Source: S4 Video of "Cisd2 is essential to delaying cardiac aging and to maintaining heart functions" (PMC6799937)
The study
The authors compare male wild-type mice, mice lacking Cisd2 and mice carrying extra copies of the Cisd2 gene, at young and old ages. They examine heart structure and function, and use isolated adult cardiomyocytes to study calcium handling, mitochondria and contractility.

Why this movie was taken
It is the wild-type example in a set of three movies, one per genotype, from the contractility assay, in which single cells are recorded without a stated external stimulus. It shows one primary cardiomyocyte isolated from an adult wild-type mouse at 3 months old. There is a single greyscale panel with black borders, and no label, clock or scale bar is visible in the frames supplied. The image looks like fluorescence, but the text available does not say which dye or imaging mode was used for this movie, so brightness should not be assumed to report calcium. Frame interval and scale are not given. The bright object at the right edge is not identified.

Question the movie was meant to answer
Do the length and shape of an unstimulated wild-type cardiomyocyte change during the recording, and if so by how much and with what timing?

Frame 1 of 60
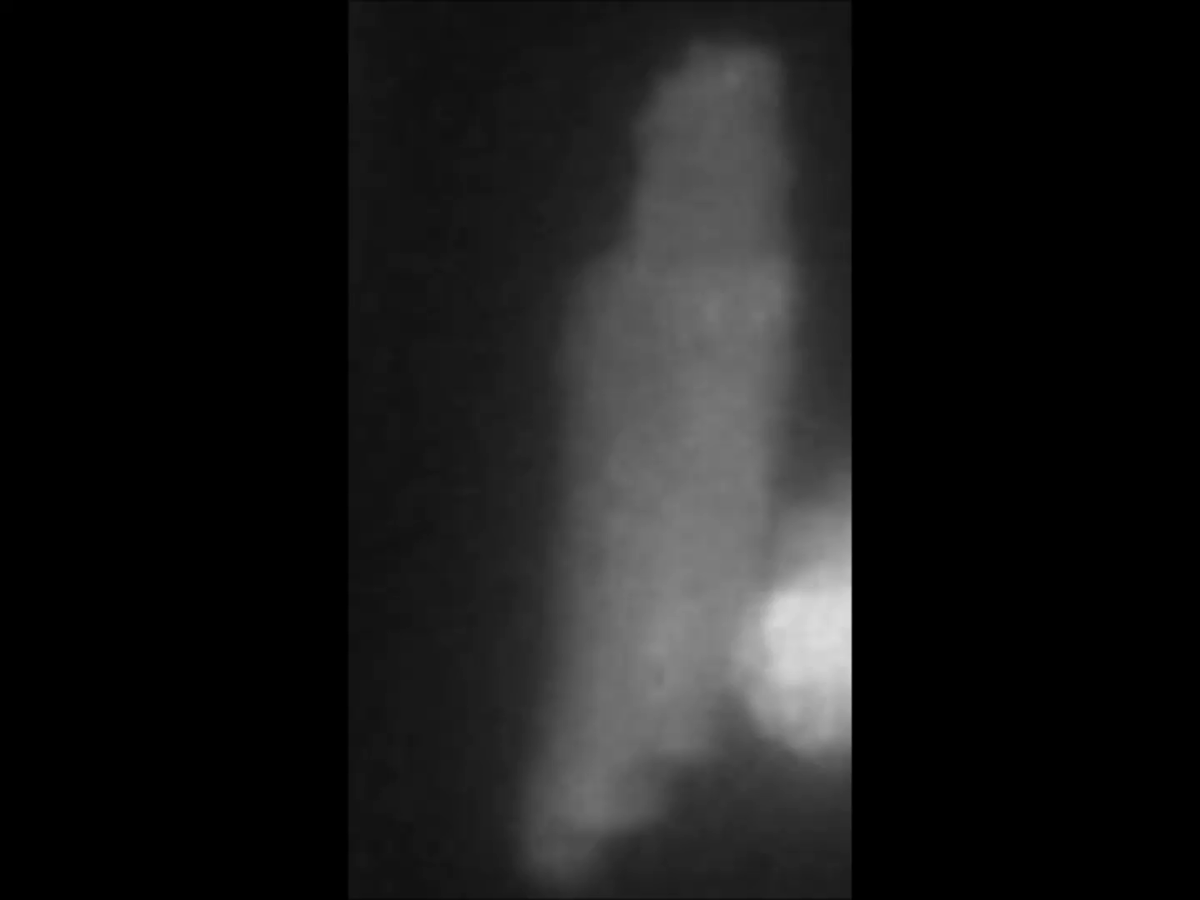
This single heart muscle cell, probably ventricular, appears to be at rest: it is a long rod several times longer than wide, without the blunt, rounded form of a hypercontracted or dying myocyte. Its stepped ends and the shoulder along one flank are typical of adult cardiomyocytes, where intercalated discs once joined it to neighbours before enzymatic isolation. One frame cannot prove diastole, and striations are not resolved, so sarcomere length cannot be read.

Inside such a cell, myofibrils run lengthwise between rows of mitochondria. Normally an action potential opens L-type calcium channels, the entering calcium triggers ryanodine receptors to release more from the sarcoplasmic reticulum, and calcium binding to troponin lets myosin pull on actin. SERCA and the sodium-calcium exchanger then clear the calcium, using energy supplied largely by mitochondria, and the cell relengthens. Cisd2, known from other work to sit at ER and mitochondrial membranes and influence calcium balance, could affect several of these steps.

The recording asks whether this wild-type cell changes length without stated pacing. A healthy, isolated ventricular myocyte is usually quiescent, so any shortening would suggest spontaneous calcium release or depolarisation. The intense object beside it is unidentified, perhaps a rounded cell.

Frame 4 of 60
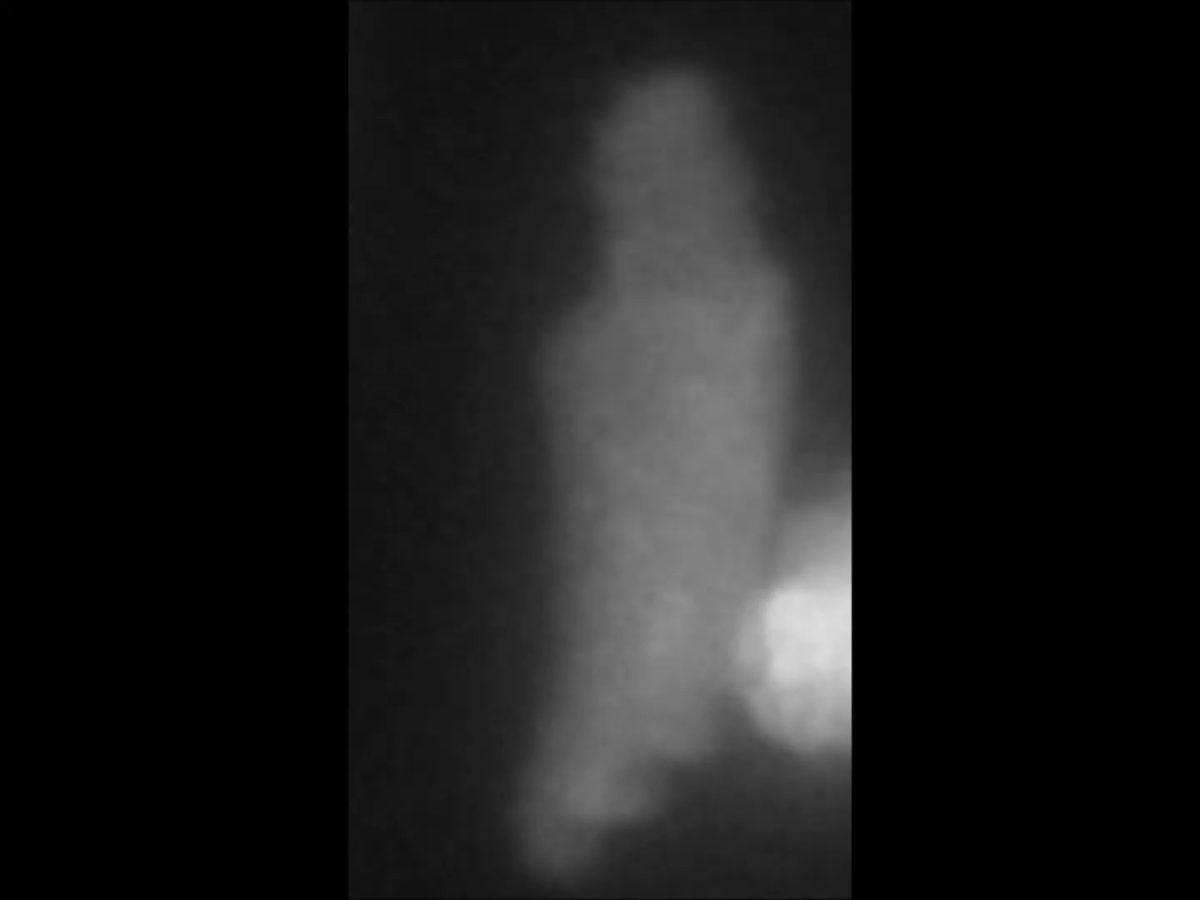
The myocyte is contracting without stated pacing: its free end has pulled in toward the cell body and swung sideways, while the opposite end has barely moved. End-to-end length falls by roughly 5%, and the cell thickens at the shoulder, as expected when sarcomeres shorten at near-constant volume. The neighbouring object stays put, so this is not stage drift. The free end also looks blurrier, so some tilt out of focus may exaggerate the shortening.

The swing suggests that myofibrils on the two flanks shortened unequally, or that one end is stuck to the dish while the other pivots freely. Underneath, a rise in cytosolic calcium is probably driving crossbridge cycling. A spontaneous action potential would activate the cell almost at once, whereas a calcium wave from overloaded sarcoplasmic reticulum would sweep along it. Two time points cannot separate these, nor show whether shortening has peaked. The quiescence expected earlier does not hold for this cell.

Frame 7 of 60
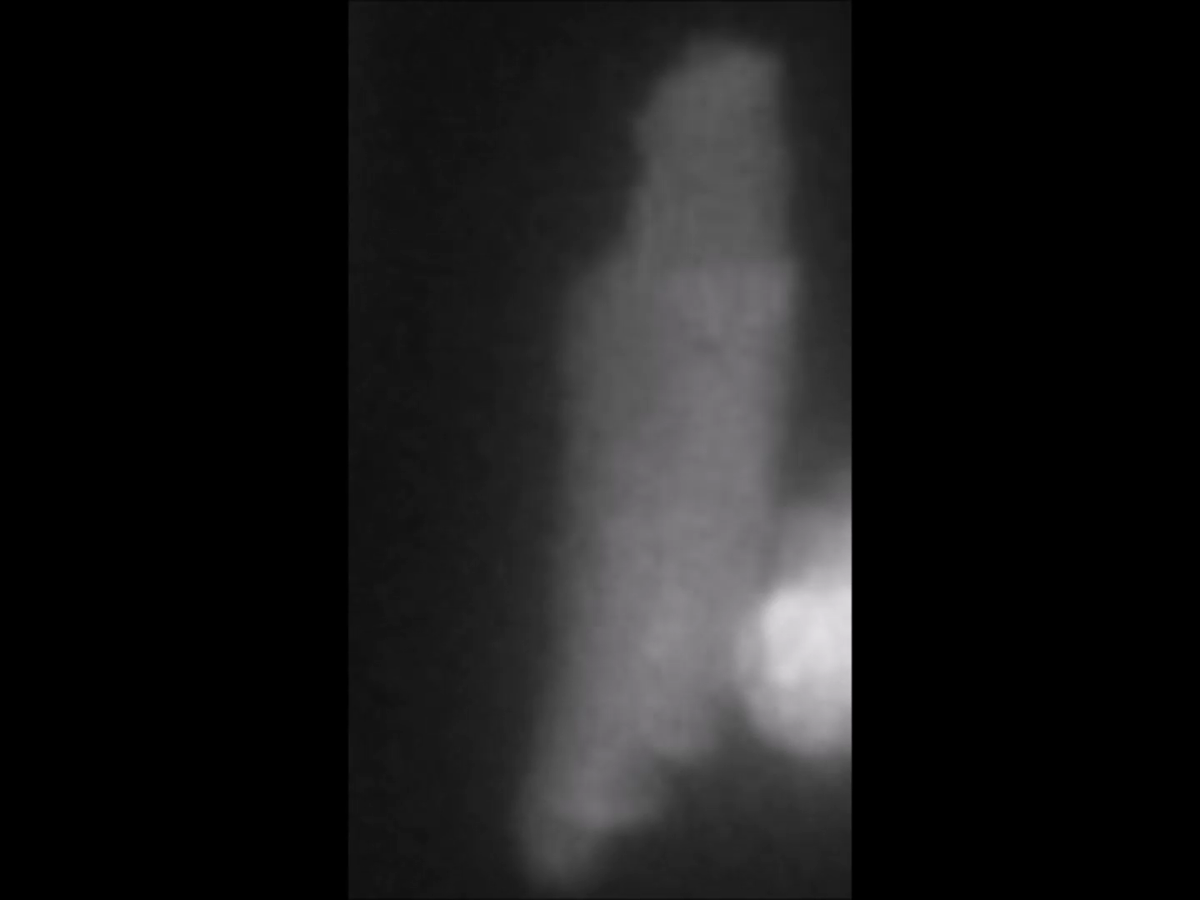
The myocyte has relaxed: its free end pushes back out and swings toward its earlier position, recovering about the 5% of length it had lost, while the shoulder narrows by nearly a tenth. This reversibility makes the shortening a beat-like twitch and argues against the irreversible hypercontracture of a calcium-overloaded, dying cell.

Relengthening probably follows a fall in cytosolic calcium. In mouse myocytes generally, SERCA returns most of it to the sarcoplasmic reticulum and the sodium-calcium exchanger expels much of the rest. As troponin loses calcium and crossbridges detach, compressed titin helps push the sarcomeres back out.

Frames 4 to 6 repeat one picture, so the apparent hold is not a plateau of the twitch, and neither the duration of shortening nor the speed of relaxation can be read. The free end also sharpens, supporting the earlier suspicion that it tilted out of focus; that refocusing, with thinning, could explain the slightly dimmer body without any calcium signal.

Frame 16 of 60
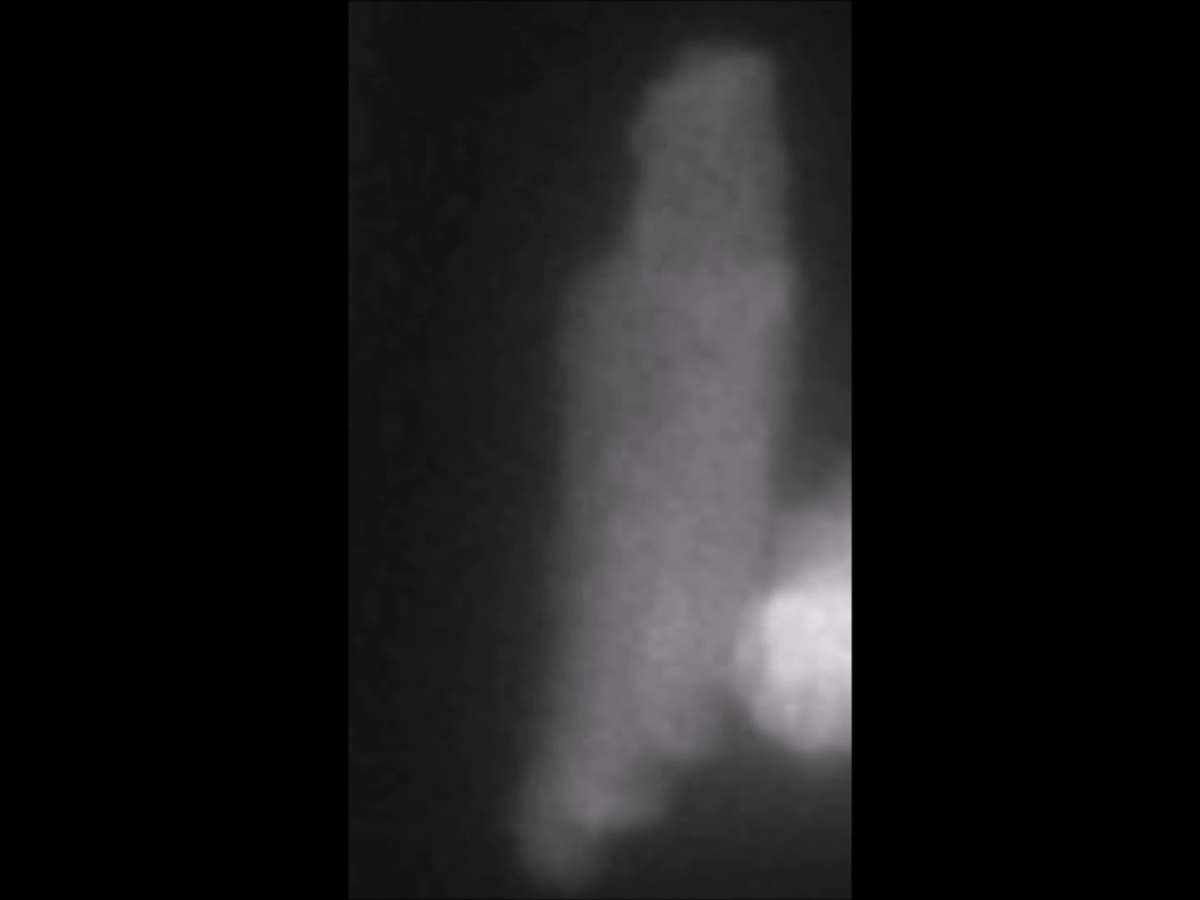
The myocyte looks relaxed in each of the three new pictures of this interval, at frames 10, 13 and 16, and no second twitch comparable to the first is visible, although a brief one falling between pictures would be missed. This fits intermittent activation better than a maintained contracture. The cell keeps nearly its full length and width. It is about 1% shorter by frames 10 to 13 and then stays there, while the opposite end stays put. That is close to the measurement limit, so slight tilt or settling of the loose end could explain it as well as weak residual crossbridge activity.

Underneath, cytosolic calcium is probably low enough that troponin leaves most actin sites blocked. In ventricular myocytes generally, inward-rectifier potassium current holds the resting membrane negative, while SERCA reloads the sarcoplasmic reticulum and ryanodine receptors recover. If spontaneous release caused the first twitch, that reloading would help set the wait before another, but one contraction cannot establish a rhythm or distinguish release from a spontaneous action potential.

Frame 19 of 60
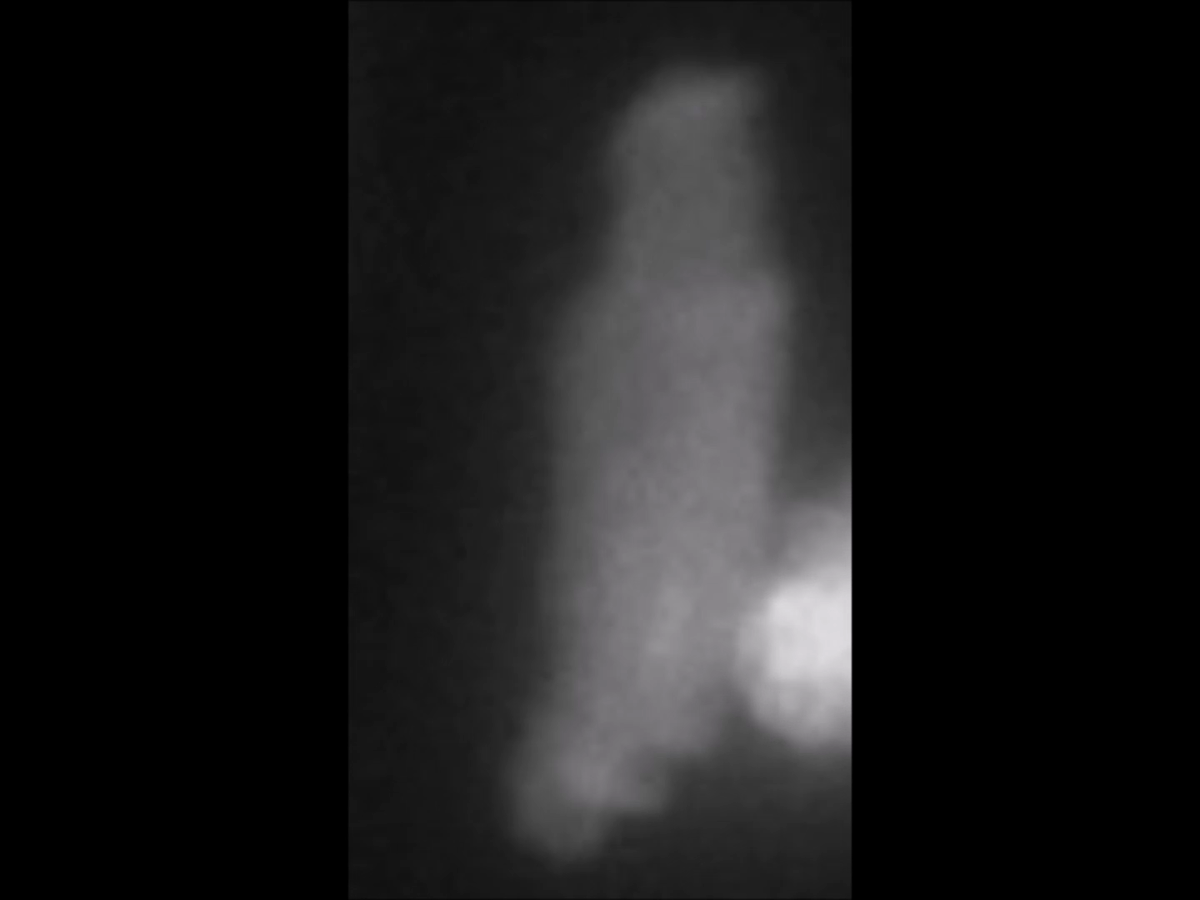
The myocyte is contracting a second time, again without stated pacing. By frame 19, the first new picture after frame 16, it is about 5% shorter and slightly thicker along its body. Its free end swings the same way and blurs as before, so some tilt may again add to the apparent shortening. The similar size of the two contractions suggests that the quiet phase let the cell recover its contractile response.

This contraction is distributed differently from the first. The opposite tip pulls in by 2-3% of cell length, almost as far as the free end, and the lower body bulges toward the outer flank, while the neighbouring object stays put. That weakens the idea that the opposite end is firmly stuck to the dish, and it means sarcomeres near that end are probably already shortening.

Cytosolic calcium has probably risen again and re-engaged crossbridges. Involvement of both ends fits near-synchronous activation by a spontaneous action potential, but a calcium wave starting near the opposite end, and not yet finished, would also pull that end in. One picture cannot separate these. Two contractions give one interval, not yet a rhythm.

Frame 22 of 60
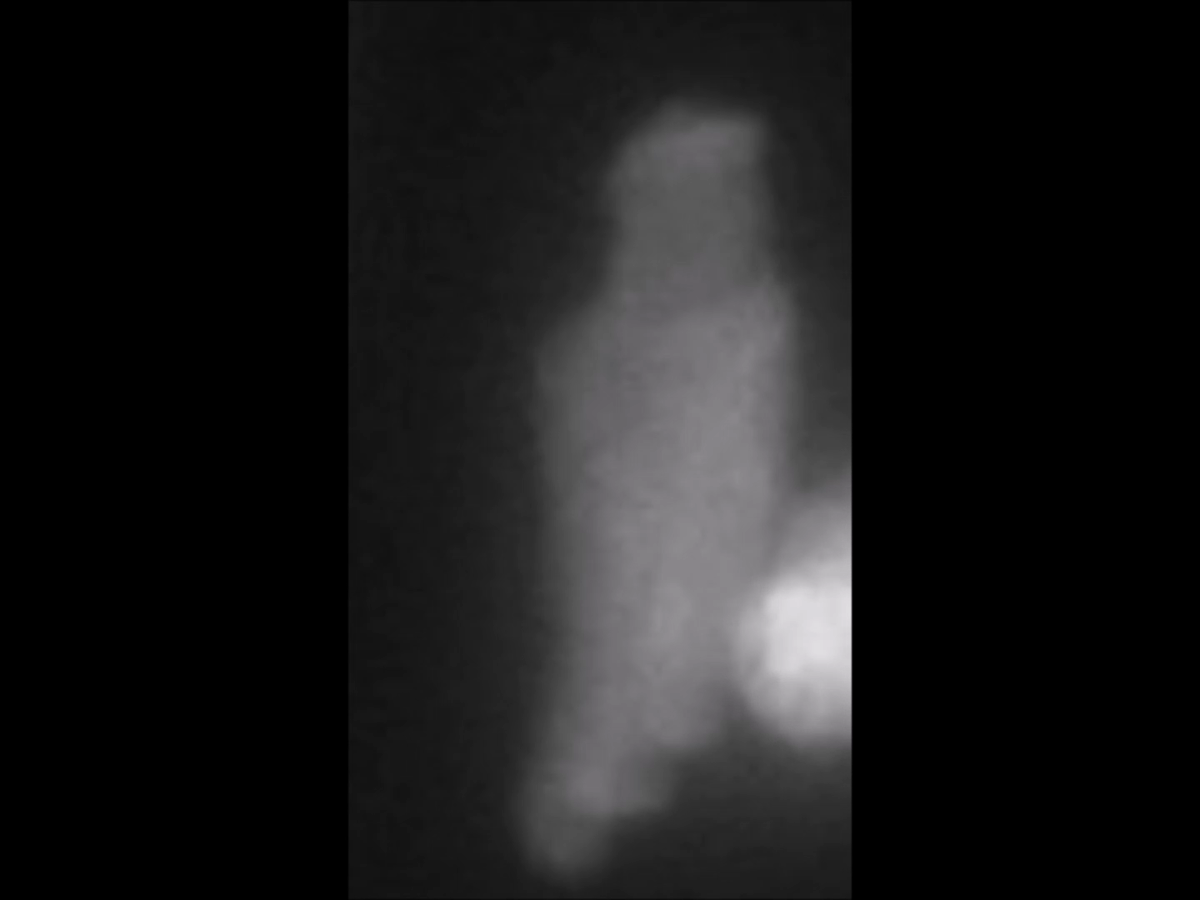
The myocyte is still in its second contraction and shortens further: end-to-end length drops by about another 3%, so frame 19 had not caught the peak. By frame 22 the narrow end beyond the shoulder pulls in and the shoulder region thickens by nearly a tenth, which fits sarcomeres shortening there.

The shortening has shifted along the cell. The opposite tip, which was drawn in at frame 19, pushes back outward by about 2% of cell length and the lower body loses its outward bulge, while the steps nearby stay almost put. Crossbridges are therefore probably more active toward the shoulder while the opposite end relaxes or is stretched. This weakens the case for near-synchronous activation and makes a calcium wave travelling toward the free end more plausible, though regional release or uneven adhesion to the dish could also do it.

The pulled-in end is sharper now than at frame 19, so blur does not simply accompany shortening. Motion during exposure or a brief tilt could explain it, and some apparent length change may still be focus.

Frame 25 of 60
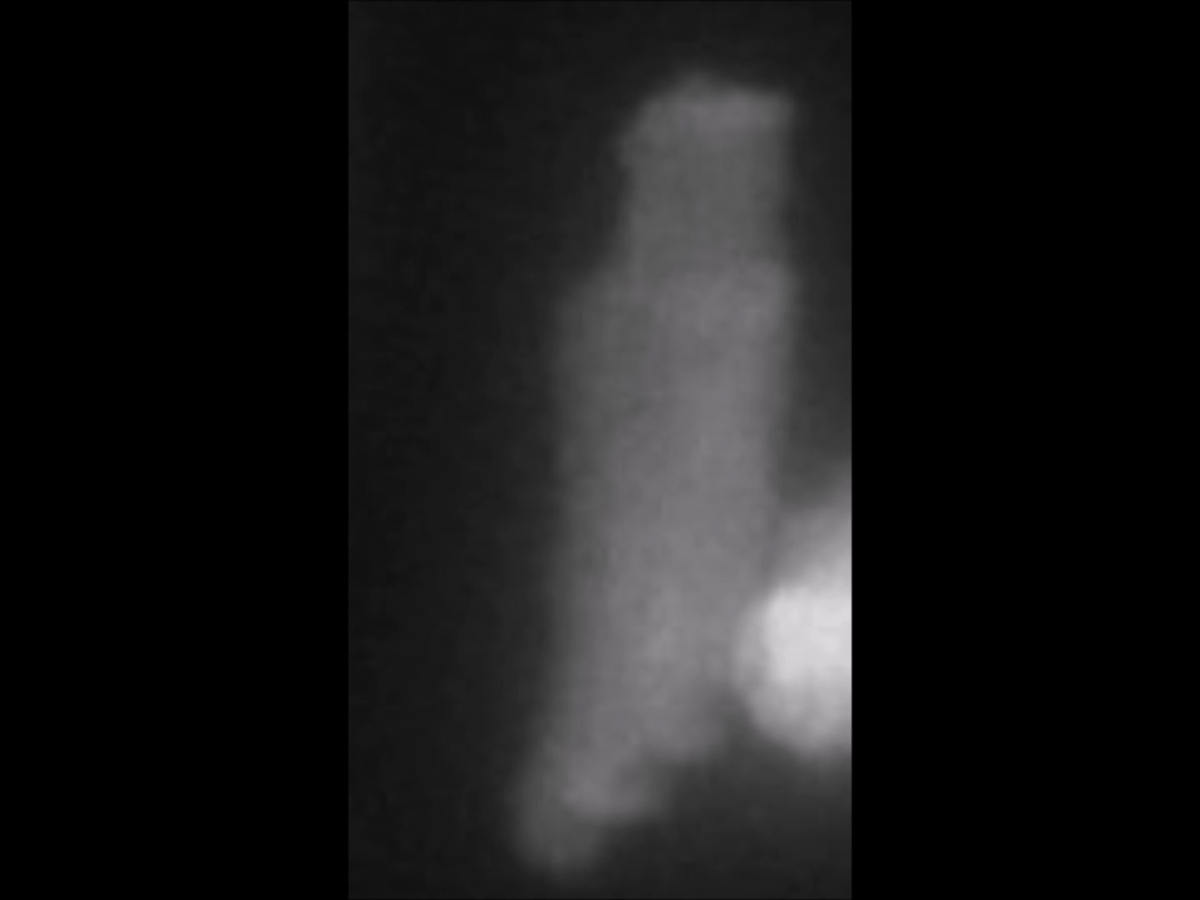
The myocyte is relaxing from its second contraction: the narrow end swings back outward, overall length rises by about 4%, and the shoulder thins by about a tenth. The body itself has relaxed almost completely, since its length and width are back to those before this contraction. The cell as a whole is still about 5% shorter than before it, and that deficit lies mainly in the narrow segment beyond the shoulder, which remains about a tenth shorter and slightly wider.

That segment is carried outward almost as a unit and does not relengthen itself, while the steps at the opposite end barely shift. Its sarcomeres may still be contracted, or it may be tilted or recoiling late.

In the body, cytosolic calcium is probably falling, releasing crossbridges and letting titin recoil. Reversing a second contraction suggests calcium removal still works there, but the lagging segment hints that relaxation is not uniform, and shape alone cannot show whether SERCA clears calcium unevenly. Relaxation centred where thickening was greatest fits regional activation, but also a synchronous twitch in an unevenly anchored cell.

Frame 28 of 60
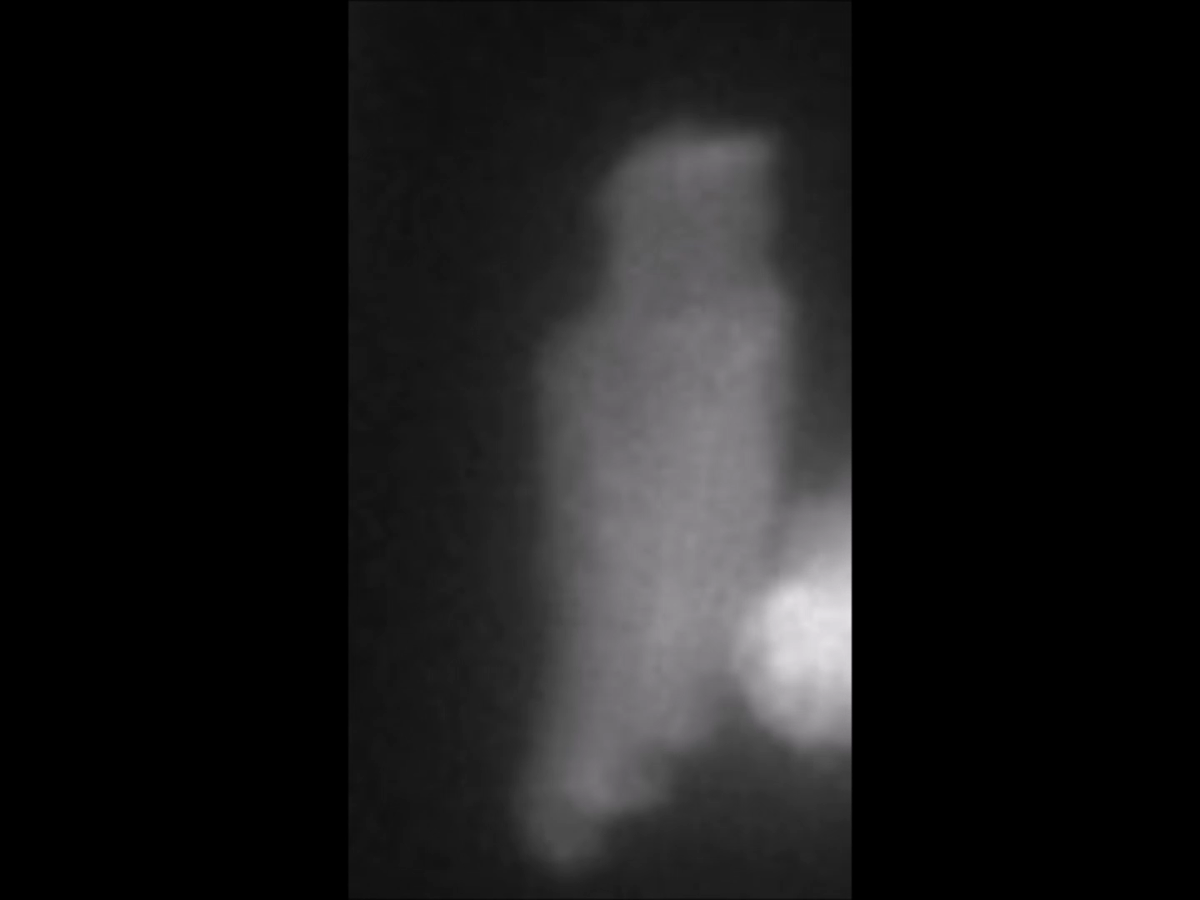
The myocyte contracts a third time, still without stated pacing. Between the pictures at frames 25 and 28 its free end pulls in, end-to-end length falls by 6-7%, and the body below the shoulder thickens by nearly a tenth. The opposite tip barely moves.

The shoulder on the outer flank retreats about one and a half times as far as that on the flank beside the unidentified object, and the free end swings toward the outer flank. That supports unequal flank shortening, though uneven attachment could also do this. The body supplies most of the shortening, as expected from its nearly full relaxation just before.

This onset follows the second by 6-12 frames, against 12-18 between the first two, so activation looks irregular if pictures are evenly spaced and no beat fell between them. Variable reloading and release by the sarcoplasmic reticulum would fit, but irregular spontaneous action potentials could too. Calcium has probably risen again, but shape cannot show it.

